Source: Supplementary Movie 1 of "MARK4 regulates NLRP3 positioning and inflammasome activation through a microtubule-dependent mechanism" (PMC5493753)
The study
The authors examine the kinase MARK4, microtubules and the NLRP3 inflammasome, an innate immune signalling complex, in macrophages and cell lines, using live imaging, protein-interaction assays and loss of MARK4.

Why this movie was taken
To watch NLRP3 directly in living cells given an inflammasome stimulus. Human THP-1 cells, differentiated into macrophages with PMA and stably expressing Cherry-NLRP3, were stimulated with nigericin (3 µM); no MARK4 knock-down is mentioned for this movie. Red is Cherry-NLRP3, green is microtubules (TubulinTracker Green), magenta is mitochondria (MitoTracker Deep Red FM). Three panels show the same field: left, NLRP3; middle, microtubules and NLRP3; right, all three. Where marks appear, the arrow indicates an NLRP3 particle and the arrowhead a mitochondrion. The video covers 105.27 s. The stated movie width is 23.3 µm; whether this is one panel or all three is not said. No clock is visible in the frames seen; frame interval and time since nigericin was added are not given.

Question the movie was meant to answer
How does NLRP3 behave over time in a stimulated cell, and how is its position related to microtubules and mitochondria?

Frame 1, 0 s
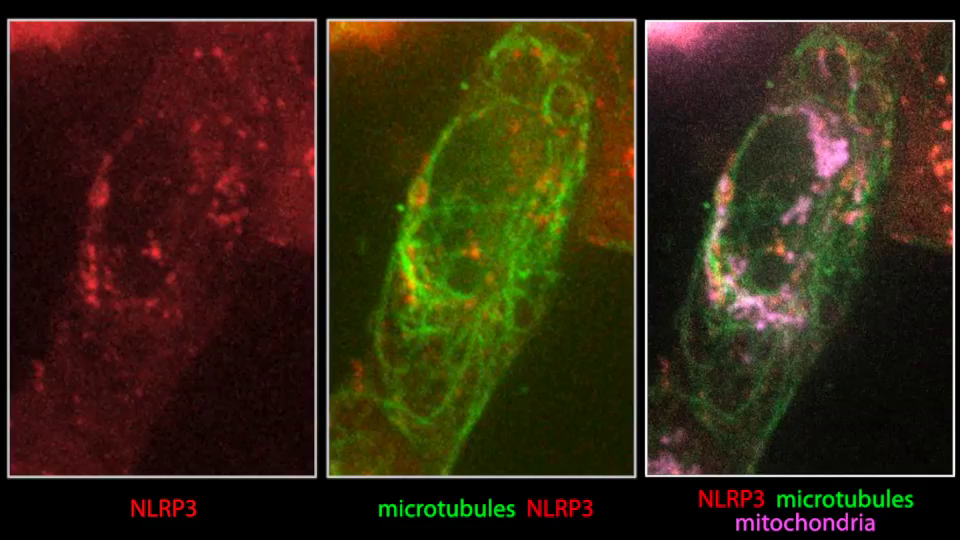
This macrophage carries NLRP3, a cytosolic sensor that in other work responds to the potassium loss caused by the ionophore nigericin by assembling with ASC and caspase-1, leading to IL-1β release and often pyroptosis. Microtubules are the tracks on which kinesin and dynein move cargo, and MARK4 phosphorylates microtubule-associated proteins, so it could influence that traffic. Mitochondria travel on the same tracks and have been proposed as a site where NLRP3 meets activating signals, though other work places nigericin-induced NLRP3 puncta on dispersed trans-Golgi membranes and not on mitochondria (PMC9402428). The movie tests whether NLRP3 moves along microtubules and meets mitochondria.

NLRP3 is already partly clustered: many small Cherry-NLRP3 particles stand out from a diffuse cytosolic pool, with no single dominant speck. With the time since nigericin unknown, some clusters may predate it or reflect overexpression. Microtubules bundle around a large oval clearing, probably the nucleus, and curl into rings at the upper pole. A smaller round space below the oval excludes diffuse NLRP3 to the same degree and is continuous with it, so it is probably the lower part of the nucleus, although a swollen vacuole is possible. Many particles lie along the thick bundle flanking the oval, where mitochondria also collect, and several overlap both. Others, such as the small cluster beside the lower round space, sit close to mitochondria but mostly apart from them. Mitochondria are gathered in clumps rather than spread as a network, possibly from nigericin stress. Overlap in one frame cannot distinguish attachment from crowding; movement must do that.

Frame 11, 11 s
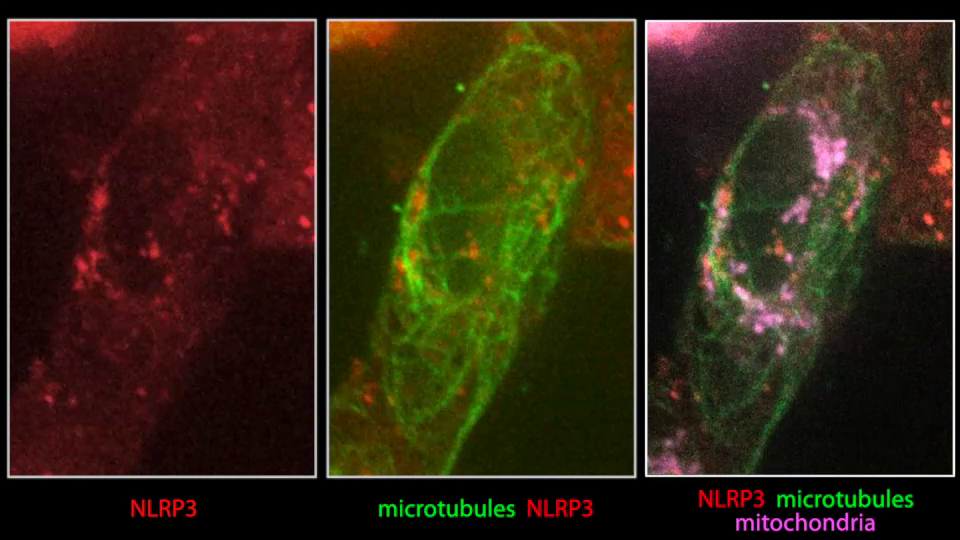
The microtubule array is being bent and rearranged within seconds, while NLRP3 clusters mostly stay local. At the upper pole, curled microtubules open, re-form into a small loop and give way to smoother arcs; below the round space, long curves become a crossing mesh. This speed suggests sliding and buckling by motors, or filaments leaving focus, as well as growth and shrinkage.

NLRP3 particles along the thick bundle regroup: the lower column draws into a streak, then a compact cluster at the bundle's outer edge. The row beneath the round space and several particles near the upper pole fade from view, through movement, dispersal or loss of focus. The cluster beside the round space barely shifts. The large mitochondrial clump also holds still, while mitochondria below the bundle align briefly, then partly separate. Bundle-associated NLRP3 thus appears more mobile, but directed transport is not yet shown, and no single speck is forming.

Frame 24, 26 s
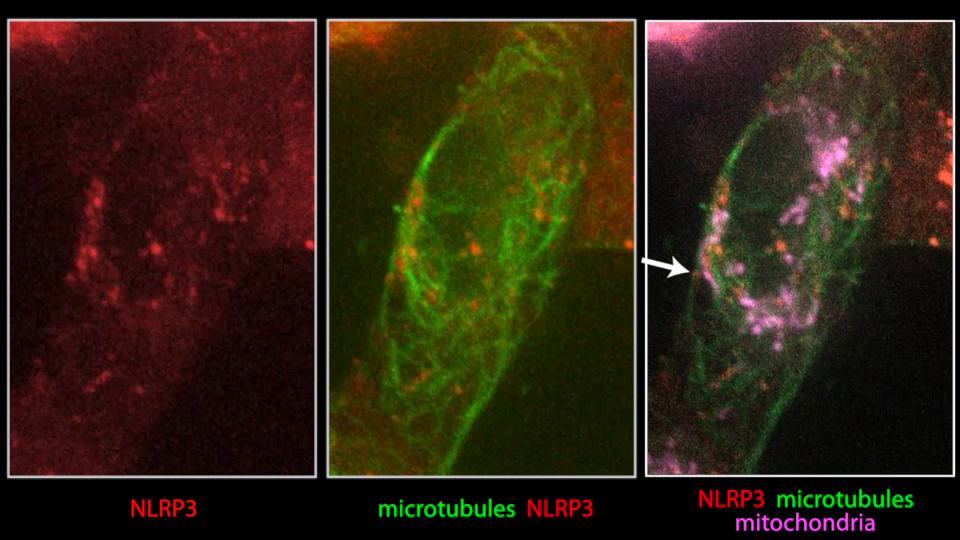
NLRP3 is redistributing along the microtubule bundle flanking the oval clearing, and one particle separates from it. The two groups separated at 11 s lengthen along the bundle by 16–18 s and form a nearly continuous column, which dims somewhat by 26 s. Spreading along the filaments fits NLRP3 particles, or the membranes carrying them, being moved by motors, but sliding of the bundle or particles entering focus could give the same pattern. Between about 22 and 26 s the arrowed particle detaches from the column's lower outer end, beside mitochondria. It lies where a thin microtubule strand splits from the bundle and runs down the cell margin, so it has a possible track, but it has not yet made a clear run.

The cluster beside the round space stays put, so the whole NLRP3 population is not drifting together. Mitochondria lining the bundle overlap the column, while the large clump is nearly stationary. This supports a shared track or crowded neighbourhood more than NLRP3 riding on mitochondria.

The upper of two microtubule strands crossing the clearing persists, while the lower one weakens by 26 s and the mesh below becomes less distinct, through depolymerization or loss of focus. NLRP3 remains in many clusters.

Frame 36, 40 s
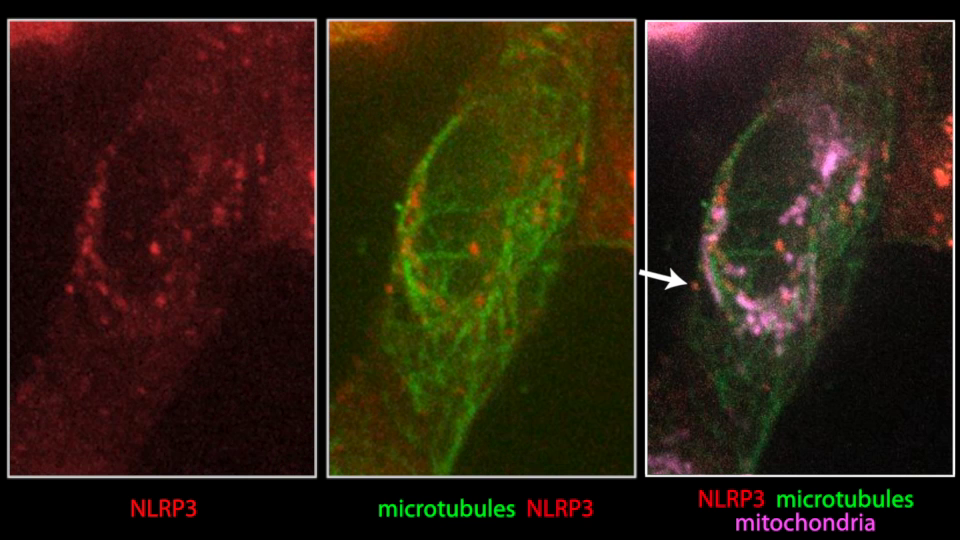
The arrowed NLRP3 particle is leaving the bundle along a separate microtubule. Between 28 and 40 s it brightens, separates from the bundle's outer edge and creeps steadily toward the lower end of the cell, staying within about 0.3 µm, the blur of the image, of the thin strand along the cell margin. The neighbouring rod-shaped mitochondrion stays on the bundle; its tip extends down the bundle by perhaps half a micrometre at the end of this interval, but along the diverging path. NLRP3 can therefore move without riding on it. This is the first fairly directed displacement, but it covers only about 0.8 µm in about 12 s, well below typical motor speeds in other work. The strand hardly shifts sideways meanwhile, so it is not simply sweeping the particle along. Slow or interrupted transport, or lengthwise sliding of the microtubule with its cargo, remains possible.

Along the bundle, the NLRP3 column resolves into a chain of particles following its curve. Clusters on the opposite flank also rearrange from a bent streak into a string near the margin, while the particle by the round space stays put.

The lower microtubule strand across the clearing is distinct again by 40 s, so its earlier weakening was probably a focus change or brief remodelling rather than lasting depolymerization.

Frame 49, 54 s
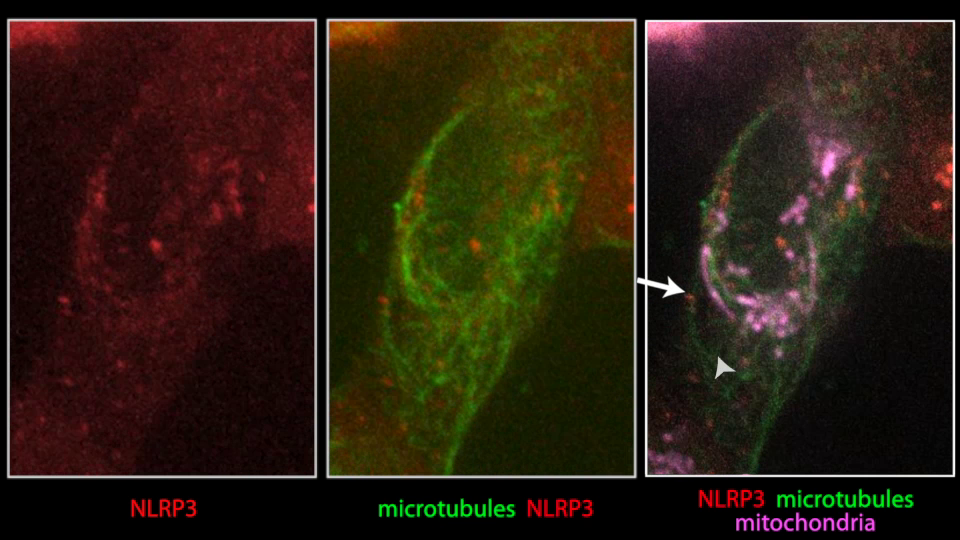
The arrowed NLRP3 particle keeps moving away from the bundle in steps: it advances by 44 s, barely shifts until 50 s, then moves again. By 54 s a microtubule strand is clearer along the margin, leading from the particle toward the lower end of the cell, so the particle probably has a track. Stop-and-go motion fits intermittently engaged motors or tethering, and pauses would help explain the low average speed, although a shifting strand could also drag it. It now appears as two adjoining spots, either two clusters meeting or one separating.

The arrowhead draws attention to a mitochondrion farther down the cell; its dye signal is weak, with an NLRP3 spot beside it. The arrowed particle has not reached it.

The NLRP3 chain on the bundle and the row below the clearing fade while mitochondria there stay distinct, suggesting departure, dispersal or a focus change affecting NLRP3 particles more. The particle by the round space remains bright, making uniform bleaching unlikely. On the opposite flank a thread-like mitochondrion becomes clearer along microtubules.

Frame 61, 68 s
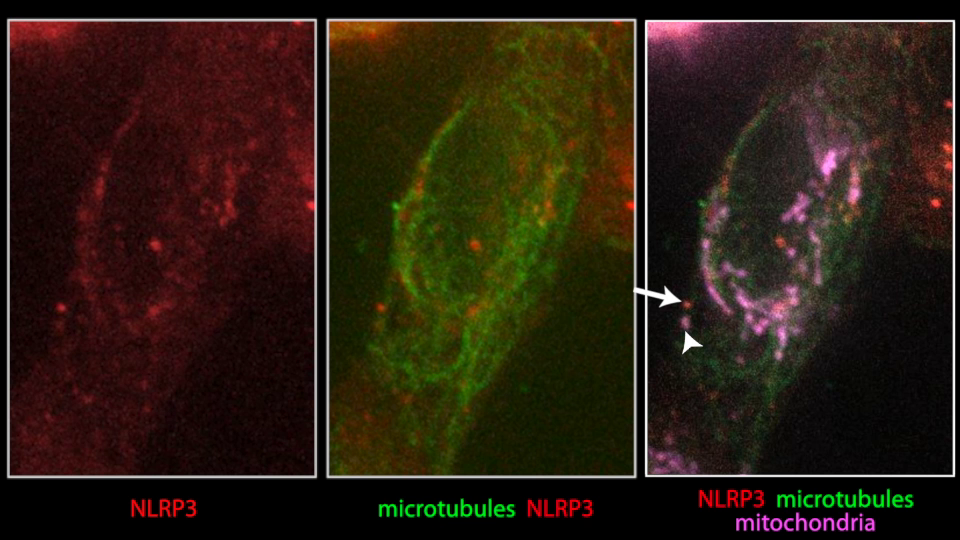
A small mitochondrion travels to the NLRP3 particle, rather than the particle going to it. The marked mitochondrion, hard to see at first, is already moving by 56 s, advances by about 1 µm between successive exposures a few seconds apart, then runs fastest at about 62–65 s up the cell margin and stops just short of the arrowed NLRP3 particle. It covers about 3.5 µm in about 9 s, at roughly 0.3 rising to 0.6 µm/s if the stated width is that of one panel, which fits motor-driven transport better than diffusion. Its dye signal brightens as it comes, so it is probably also entering focus. Its track is uncertain because the marginal microtubules are bending into loops.

The particle, split in two around 59 s and then mostly a single spot, stays nearly in place during the approach. Between 65 and 68 s the two shift slightly down the margin together, still separated by a small gap. This could be a first sign of tethering, or one moving microtubule carrying both. Weak NLRP3 signal also lies on the mitochondrion, so it may have brought some along.

Elsewhere, NLRP3 stretches into a thin streak up the bundle and reappears among mitochondria below the clearing, where that clump loosens.

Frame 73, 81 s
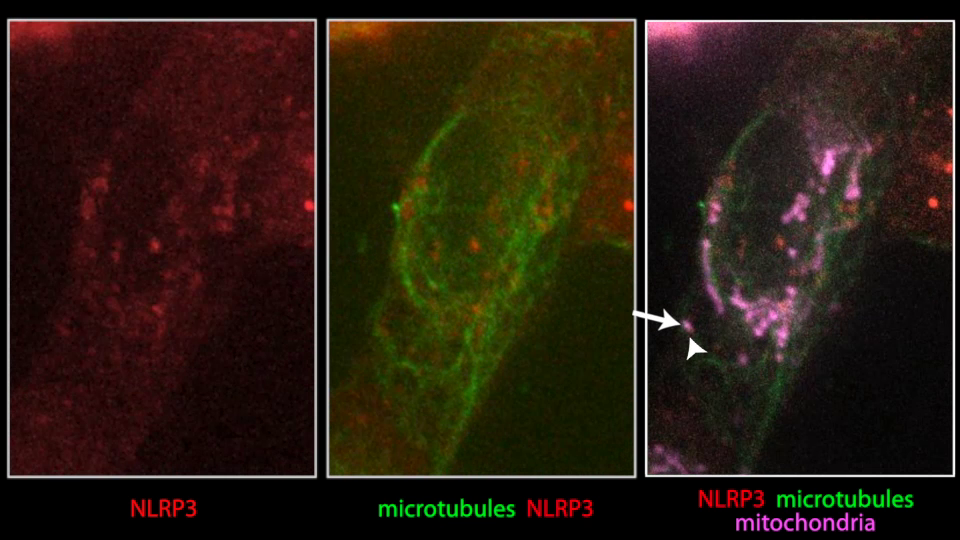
The NLRP3 particle reaches the small mitochondrion and then largely disappears from view. Although the mitochondrion made most of the approach, NLRP3 closes the last gap: by 72 s the particle has moved down the margin and nearly touches the organelle, and by 75 s only an elongated spot with weak Cherry signal is left. The mitochondrion barely shifts from then to 81 s. This could be docking, but light microscopy cannot show molecular contact, and a meeting on one track is also possible. A marginal microtubule still runs past the pair, but it bows outward and leaves them up to several tenths of a micrometre on its inner side, so it is unclear whether they are still on it.

The particle's Cherry signal falls by more than half around the meeting, while the particle by the round space hardly dims, so bleaching is not the cause. Cherry on the mitochondrion is no stronger than the weak signal it carried before the meeting, so the missing NLRP3 has not clearly been added to it. NLRP3 may have dispersed, left focus or passed by; there is no sign of growth into a speck.

On the bundle, the NLRP3 streak gives way to compact clusters beside mitochondria, while the particle by the round space stays put. On the opposite flank, a mitochondrial thread bends with the microtubules, consistent with mechanical coupling.

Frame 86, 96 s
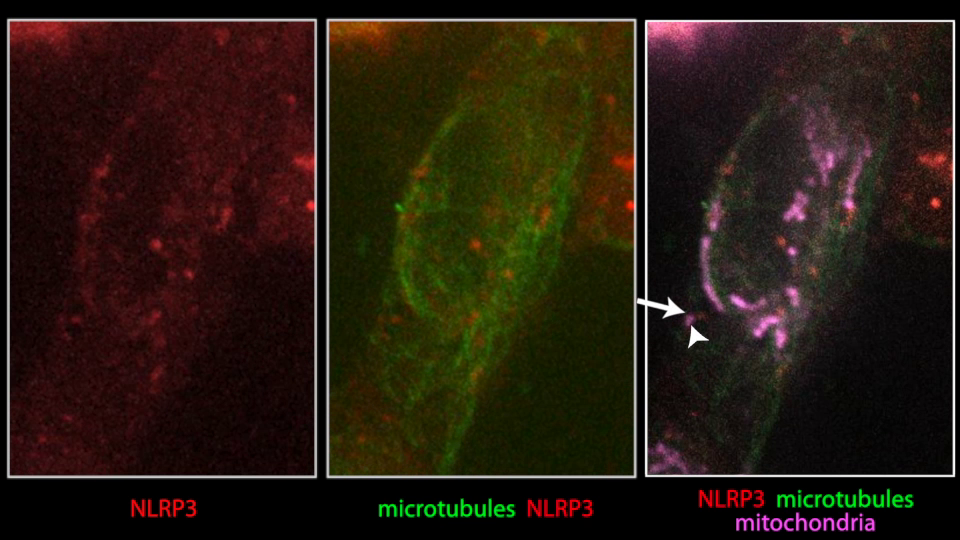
An NLRP3 spot reappears beside the small mitochondrion, and the two stay neighbours rather than a fixed unit. At about 82 s a distinct Cherry spot stands just up the margin from the organelle. It then weakens, and the nearest NLRP3 signal, shifting to the inner side, lies between about 0.5 and 1.4 µm from the mitochondrion through 96 s. The mitochondrion itself creeps up the margin by about half a micrometre. A loose or intermittent tether would fit, but so would two objects kept near each other by the same marginal microtubules. The earlier Cherry loss may therefore have been partly focus or orientation, although the dim interval means this spot may not be the same particle.

On the flank opposite the bundle, NLRP3 persists as a cluster at the lower end of a mitochondrion that now looks straighter and longer, a second sustained association. On that flank the bent mitochondrial thread fades, while the rod on the bundle stays bright and the clump below the clearing thins into separate pieces. With new microtubule arcs appearing near the upper pole, a focus shift may explain part of this. The particle by the round space remains fixed, and no dominant speck has formed.

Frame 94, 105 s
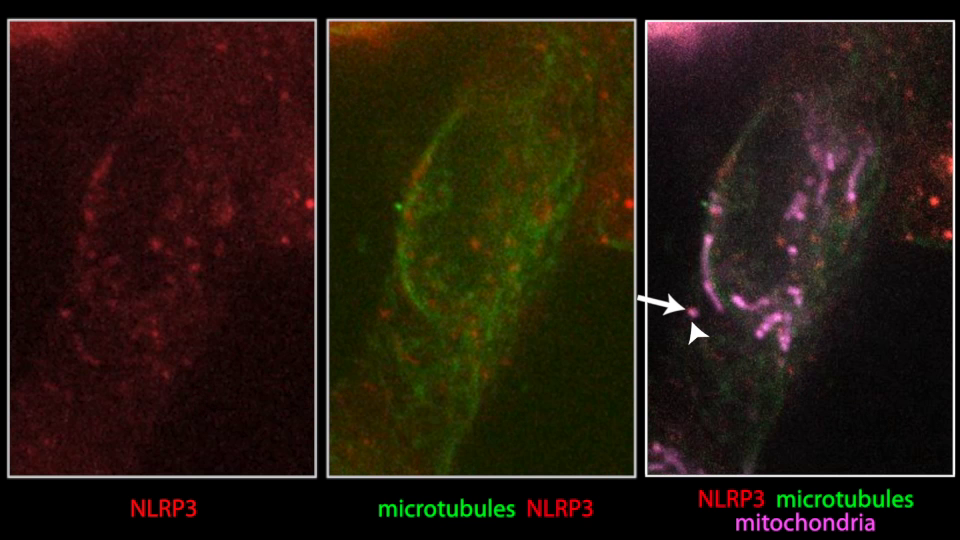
NLRP3 and the small mitochondrion end the movie closely overlapped, and again the mitochondrion makes the last move. Until about 99 s a weak NLRP3 spot lies roughly 0.6 µm up the margin from the organelle. By the next exposure, at about 101 s, the mitochondrion has stepped about 0.6 µm up the margin, while the NLRP3 spot stays where it was. The two then sit within about 0.2 µm of each other, below what this image can separate, with brighter Cherry signal, and nearly stop. This could be the particle that arrived some 30 s earlier or another NLRP3 spot, because the signal was too weak in between to follow. Repeated close approach favours some affinity or a shared track, though focus or rotation could explain the tighter overlap, and their track remains unclear.

Along the flank nearer this pair, NLRP3 clusters give way to a thin streak following the microtubules; on the far flank, NLRP3 stays at the lower end of the straight mitochondrion, though more diffuse. The particle by the round space holds its position. The movie thus supports NLRP3 moving along a microtubule and coming close to mitochondria, but shows neither assembly of a single speck nor MARK4's role.

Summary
In this nigericin-treated macrophage, NLRP3 is spread between a diffuse cytosolic pool and many small clusters, among microtubules that bend and rearrange within seconds. At 0 s many clusters lie along the bundle flanking the probable nucleus, beside mitochondria. By 16–26 s they lengthen into a column along that bundle. At 22–26 s one particle separates from the column's end where a thin microtubule strand splits off, and by 54 s it has moved stepwise along that strand down the cell margin, leaving the neighbouring mitochondria. A small mitochondrion then runs up the margin from about 56 s, fastest at 62–65 s, consistent with motor transport. The two come together at 72–75 s, when the particle's Cherry signal falls by more than half. An NLRP3 spot reappears near the mitochondrion at 82 s, stays a variable distance from it, and overlaps it closely from about 101 s, when the mitochondrion steps onto it. Elsewhere, bundle clusters become fewer and dimmer, while one particle by the round space stays put. Motors, tethering and sliding microtubules could all contribute; focus changes limit the reading of fading clusters. No dominant speck forms.

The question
Partly answered. NLRP3 clusters rearrange over seconds, and many lie along microtubules (0, 26 s). One particle follows a marginal strand to within about 0.3 µm (26–54 s), covering 0.8 µm in the first 12 s and pausing on the way. Motor-driven transport is likely rather than proven, since the strand could also slide. NLRP3 can move without a mitochondrion, then come close to one (72–75, 101–105 s). Between those times the NLRP3 signal is weak and 0.5–1.4 µm away, so continuous attachment is not shown, nor that it is the same particle throughout. Other work found nigericin-induced NLRP3 puncta on dispersed trans-Golgi membranes and not on mitochondria (PMC9402428), so a Golgi-derived carrier passing a mitochondrion is a real alternative. This is one marked encounter in one cell, without an unstimulated or MARK4-depleted comparison here, so neither nigericin dependence nor MARK4's role can be judged.

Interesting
First, the mitochondrion makes most of the approach (56–65 s), and again the final one at about 101 s. Organelle transport, not only NLRP3 transport, could therefore set encounter rates. I am fairly sure of the motion, unsure it is typical. Tracking many pairs in three dimensions, with mitochondrial adaptors such as Miro or TRAK depleted, would test this.

Second, the particle by the round space hardly moves for 105 s while others rearrange. The round space is probably part of the nucleus, so the particle may be anchored at the nuclear surface or to nearby Golgi or endosomal membrane. Its immobility is clear; the anchor is a guess. Nuclear and Golgi markers and microtubule depolymerization would help, as would photobleaching recovery to test NLRP3 exchange.

Third, mitochondria go from clumps at 0 s to separate rods and threads by 105 s, and the rod on the bundle lengthens down it by more than a micrometre between about 28 and 54 s. This could be pulling along microtubules as they rearrange, or altered mitochondrial dynamics under nigericin. Confidence is low, because focus and fading haze could contribute. Volume imaging with a matrix fluorescent protein, with and without nigericin, would separate these.

